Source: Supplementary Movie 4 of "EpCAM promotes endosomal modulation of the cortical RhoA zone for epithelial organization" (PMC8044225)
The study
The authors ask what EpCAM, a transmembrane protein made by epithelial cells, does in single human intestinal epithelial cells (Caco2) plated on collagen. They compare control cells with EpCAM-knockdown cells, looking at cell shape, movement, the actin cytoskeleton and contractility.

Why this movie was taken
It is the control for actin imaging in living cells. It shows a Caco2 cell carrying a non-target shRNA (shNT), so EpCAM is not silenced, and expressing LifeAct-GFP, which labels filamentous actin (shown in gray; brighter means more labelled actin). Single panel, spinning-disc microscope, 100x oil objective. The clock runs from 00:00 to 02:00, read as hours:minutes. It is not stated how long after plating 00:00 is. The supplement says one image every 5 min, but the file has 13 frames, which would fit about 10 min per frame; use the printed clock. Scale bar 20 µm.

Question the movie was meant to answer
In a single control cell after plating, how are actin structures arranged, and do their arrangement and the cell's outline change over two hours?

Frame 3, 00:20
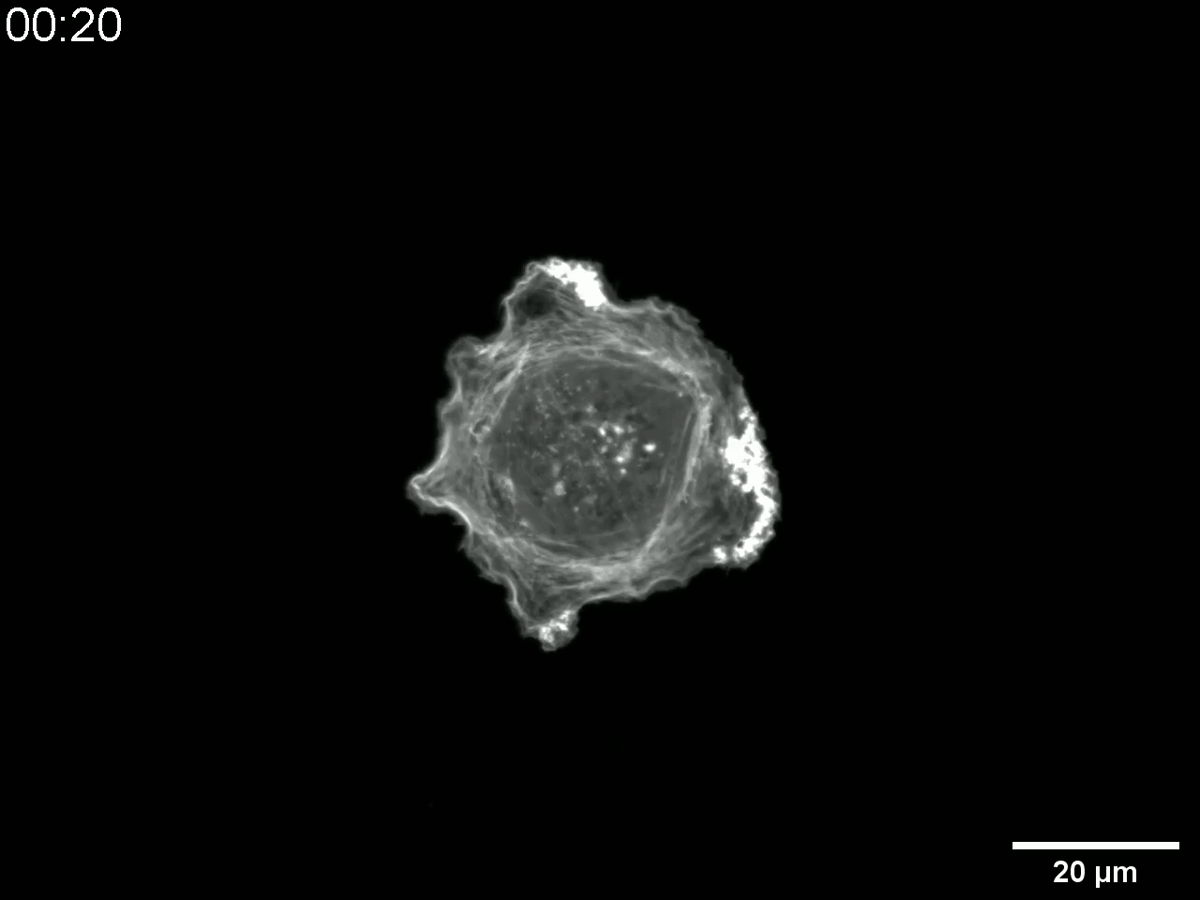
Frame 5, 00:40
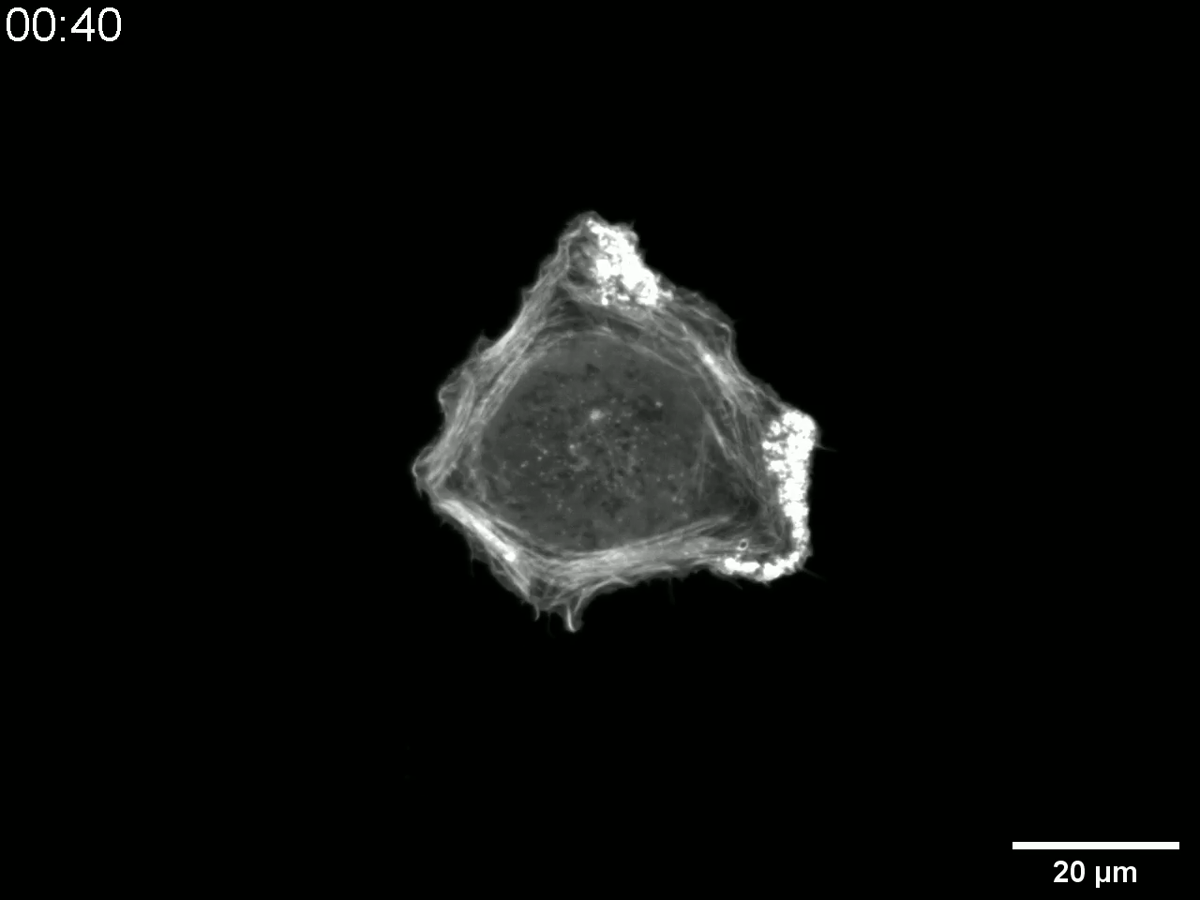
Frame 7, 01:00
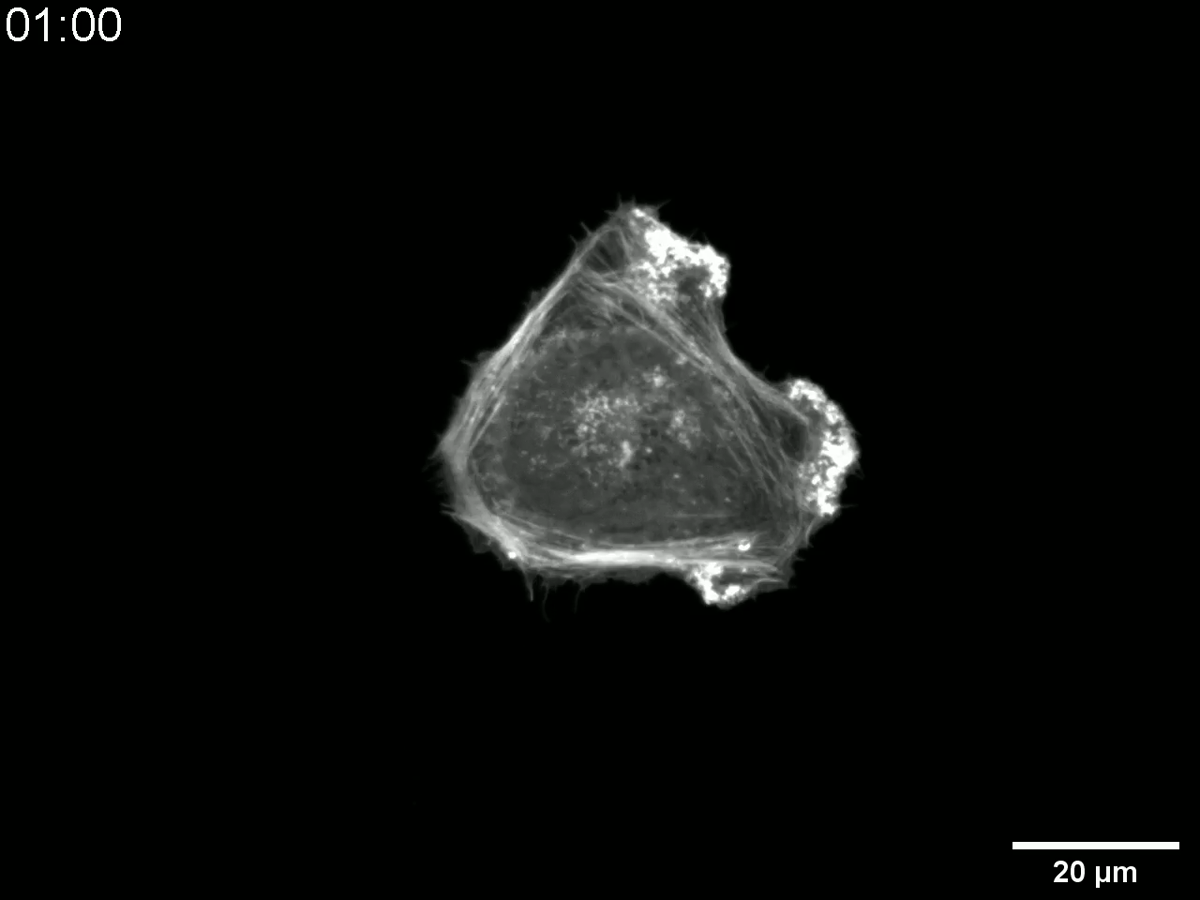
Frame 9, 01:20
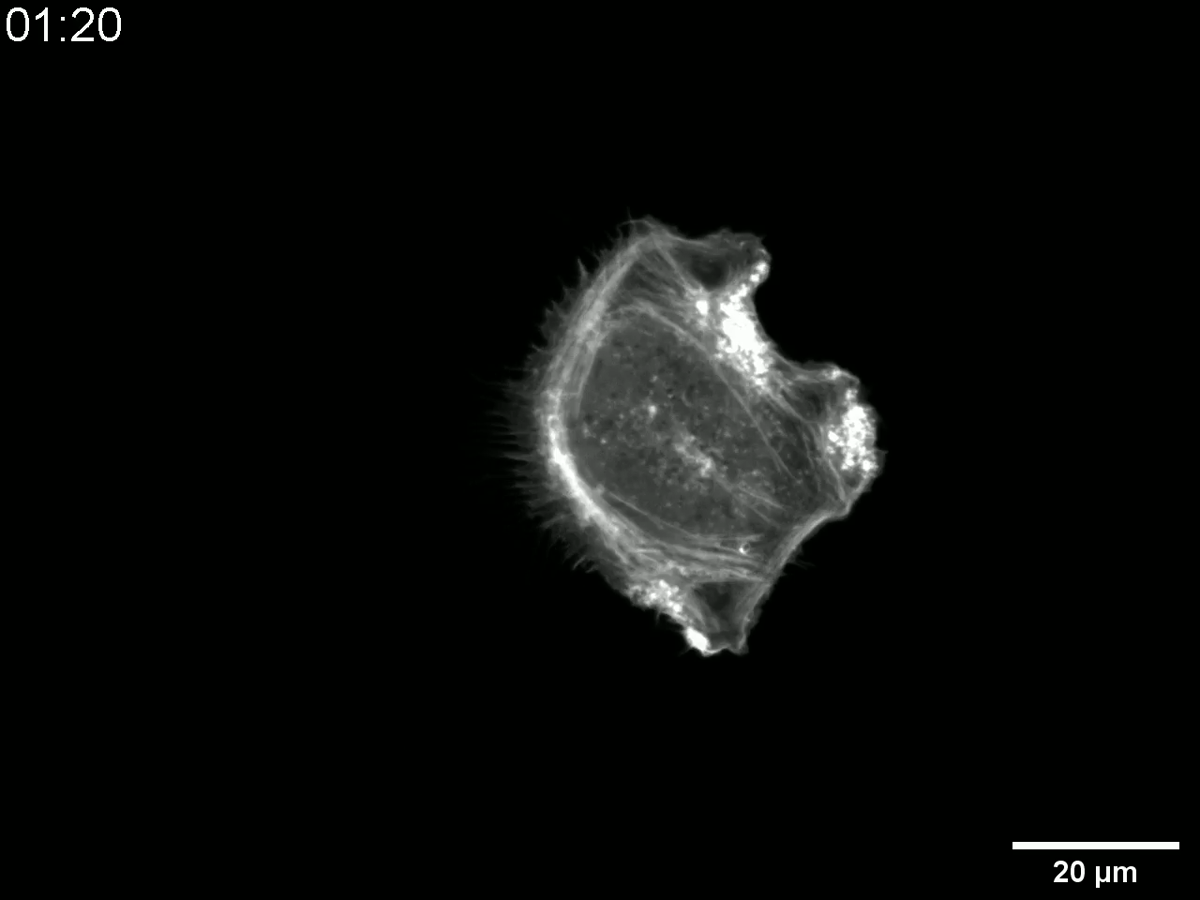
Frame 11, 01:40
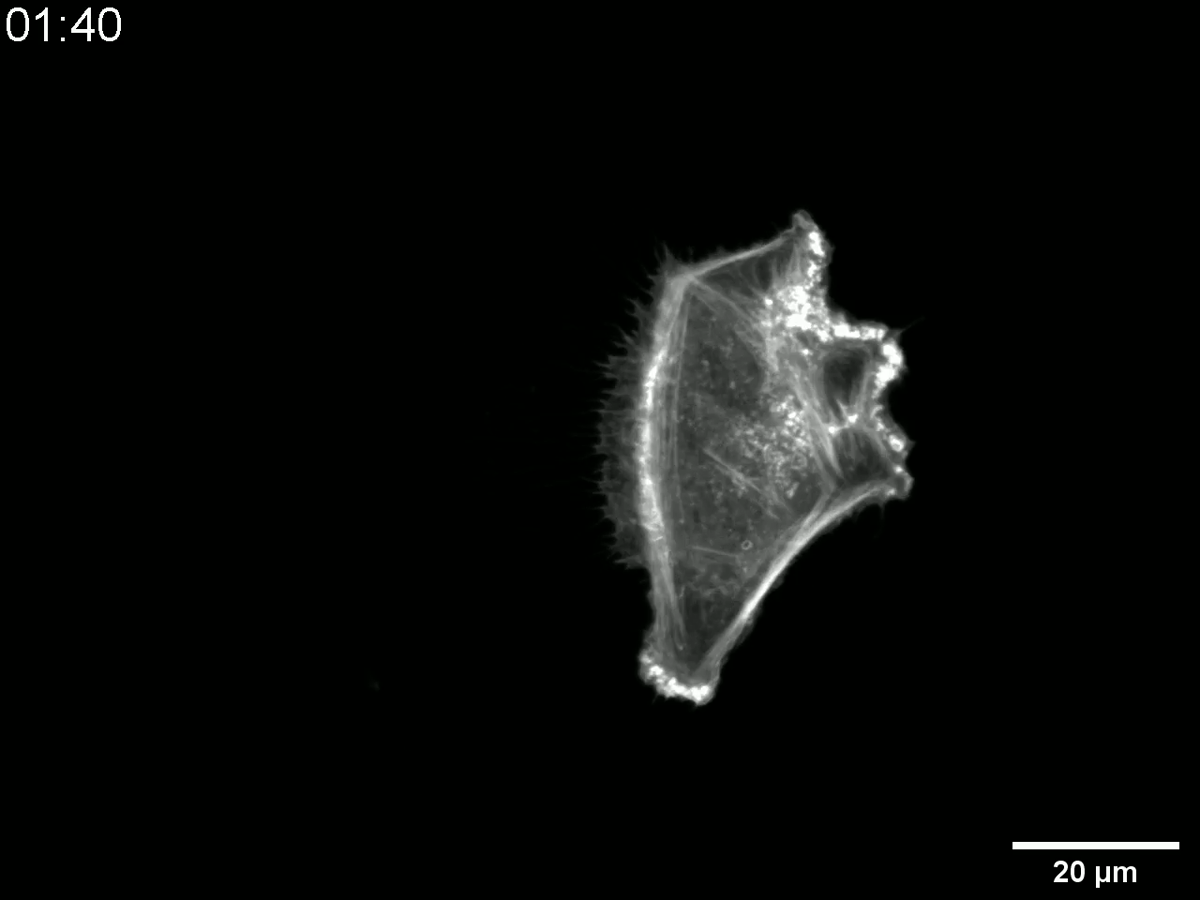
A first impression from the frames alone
Micrometre-sized actin ring stays at one spot on the collagen while the cell crawls over it, and looks doubled at the end. Seen: a ring about 1 µm wide with a dark centre is recognisable from about 00:20 and clear at 00:40, 00:50 and 01:00. It is again visible at 01:10, 01:20, 01:40 and 02:00, within about 1 µm of the same substrate position, although the cell centre moved about 25 µm. It is weak or unresolved in some frames, including 01:30 and 01:50. At 00:00-00:10 this spot lay outside or at the cell edge, so the ring appears only once cell covers it. At 02:00 a second bright ring or spot lies beside it. Inference: the cell repeatedly rebuilds actin around a fixed object or site, such as a collagen-bound particle, a local matrix defect, a stalled uptake cup or a podosome-like adhesion. Its persistence through patch departure, bundle loss and rear approach suggests a local cue from the substrate rather than from the cell's front-rear state.

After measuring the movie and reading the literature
Actin ring stays put while cell crawls over
In one crawling human gut cell, a one-micrometre ring of actin with a dark centre appears when the cell covers one spot on the dish and is seen there on and off for 100 minutes while the cell moves 23 µm, probably because a tiny unseen particle or bump lies underneath.

Untested first: no image shows an object at the site, a dent in the membrane, or actin turnover, and the finding rests on 1 site in 1 cell.

What is seen is nonetheless real. Between 00:10 and 00:20 the lower right protrusion of this Caco2 cell covers a spot that was flat black and outside the cell. A dark dot then lies there, ringed by actin from 00:30. By eye its core can be placed in 11 of 11 covered frames; the ring score is above the 99th percentile of cell positions in 7 of 11. The ring is about 1.0-1.4 µm across. From 00:50 it keeps its place to about 0.3 µm, while the cell centre moves 23 µm between 00:20 and 02:00. With the same template over all positions it ranks first of 77,837, z = 9.9, next best 4.7; no site moving with the cell exceeds 6.1. It is neither chance overlap nor, probably, a carried organelle.

Corrections to the first reader: at 01:00 the ring is a saturated crescent around a small dip. The "doubling" at 02:00 is a filled spot 1.5 µm away, not a second ring.

The wall sinks to its surroundings at 01:30 and 01:50 and is bright at 01:40 and 02:00, without matching change in sharpness. In those two faint frames the core is weak: 0.976 and 0.907 percentile at the fixed site, and unremarkable if the site is not given. That the core bridges the gaps is therefore likely, not proven.

The best explanation is a particle, collagen clump or pit that dents the lower membrane, with actin coming and going around it (inference, about 70%). A stalled uptake cup cannot be separated from this. A podosome is unlikely because its centre should be bright in actin. A cue in the substrate is thus supported; independence from front-rear state is only partly so, since the rear edge never reaches the site.

The paper uses this movie for arcs and stress fibres. Fig. 2a shows another cell, and Supplementary Fig. 2 has no such ring. Movie 5, the only other actin movie opened, has no outlying fixed ring, but its cell does not crawl.

In print, neutrophils crawling over beads or collagen fibres recruit WASP, Arp2/3 and actin to stationary invaginations; fibroblasts envelop 2 µm beads in actin. What remains new is one epithelial example lasting 100 min. The contrast with neutrophils, which lose WASP in the rear half, is suggestive but cannot rest on one site.

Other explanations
1. Stalled uptake cup around a stuck particle, 13%. For: closed ring, one-sided crescents at 00:50, 01:00 and 01:20, blob beside it at 02:00. Against: no inward movement in 100 min. Not separable from the leading view with these data.

2. Podosome- or rosette-like adhesion made by the cell without an object, 8%. For: size, ring, substrate-fixed. Against: a podosome's centre is bright in actin, here dark; solitary; spans 100 min.

3. Trans-cellular hole, 3%. For: dark core. Against: core at 55-110 grey levels, not black, though blur could fill it.

4. Vacuole or macropinosome, 4%. Against: would travel with the cell; no site in the moving frame reaches this score. Vacuole-like rings in Movie 5 are larger and change place.

5. Artefact or chance overlap of gaps, about 2%. Against: flat black before coverage, rank 1 of 77,837.

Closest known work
Nearest, PMC8719638 (opened, passages): WASP in HL-60 neutrophils. Same: foci stationary on the coverslip while the cell moves, recruited within seconds when cells crawl over beads, enriched at invagination necks, with local Arp2/3 and actin; also at collagen fibres. Differs: neutrophils, 100-500 nm beads, minutes; WASP is lost in the rear half although the dent persists. Left as new here: an epithelial example, ring about 1.0-1.4 µm, 100 min, in one site.

PMC7835802 (opened, passages): 3T3 fibroblasts, 2 µm beads enveloped by actin at 15 min to 3 h. Differs: beads added on top, fixed cells, beads later nearer the nucleus.

Abstract only: PMC8185649 (WAVE rings of 230 nm at saddle curvature, actin-independent); PMC6148028 (frustrated endocytosis at clathrin plaques, plaque formation independent of actin); PMC12864879 (curvature-initiated Cdc42-FBP17-N-WASP actin nucleation); PMC1327690 (cortactin around debris in Sertoli cells).

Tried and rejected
Against my reading: ring score at the fixed site is unremarkable in 4 of 11 frames (3, 7, 10, 12) and the core is weak in 10 and 12; Movie 5 gave no outlying fixed site, where the cell's stillness makes it a weak control. The core at frame 3 is off the later position.

Methods dropped: the first hole detector passed about 24% of pixels (40-58% in Movie 5), too permissive, though it ranked this site first, and that script stopped at frame 7. The unconstrained tracker jumped to neighbouring gaps in frames 4 and 7; the tight one failed only in frame 7, read from raw pixels.

Not possible: object before coverage (black level clipped); stage drift (no background feature); site after the cell leaves (never happens).

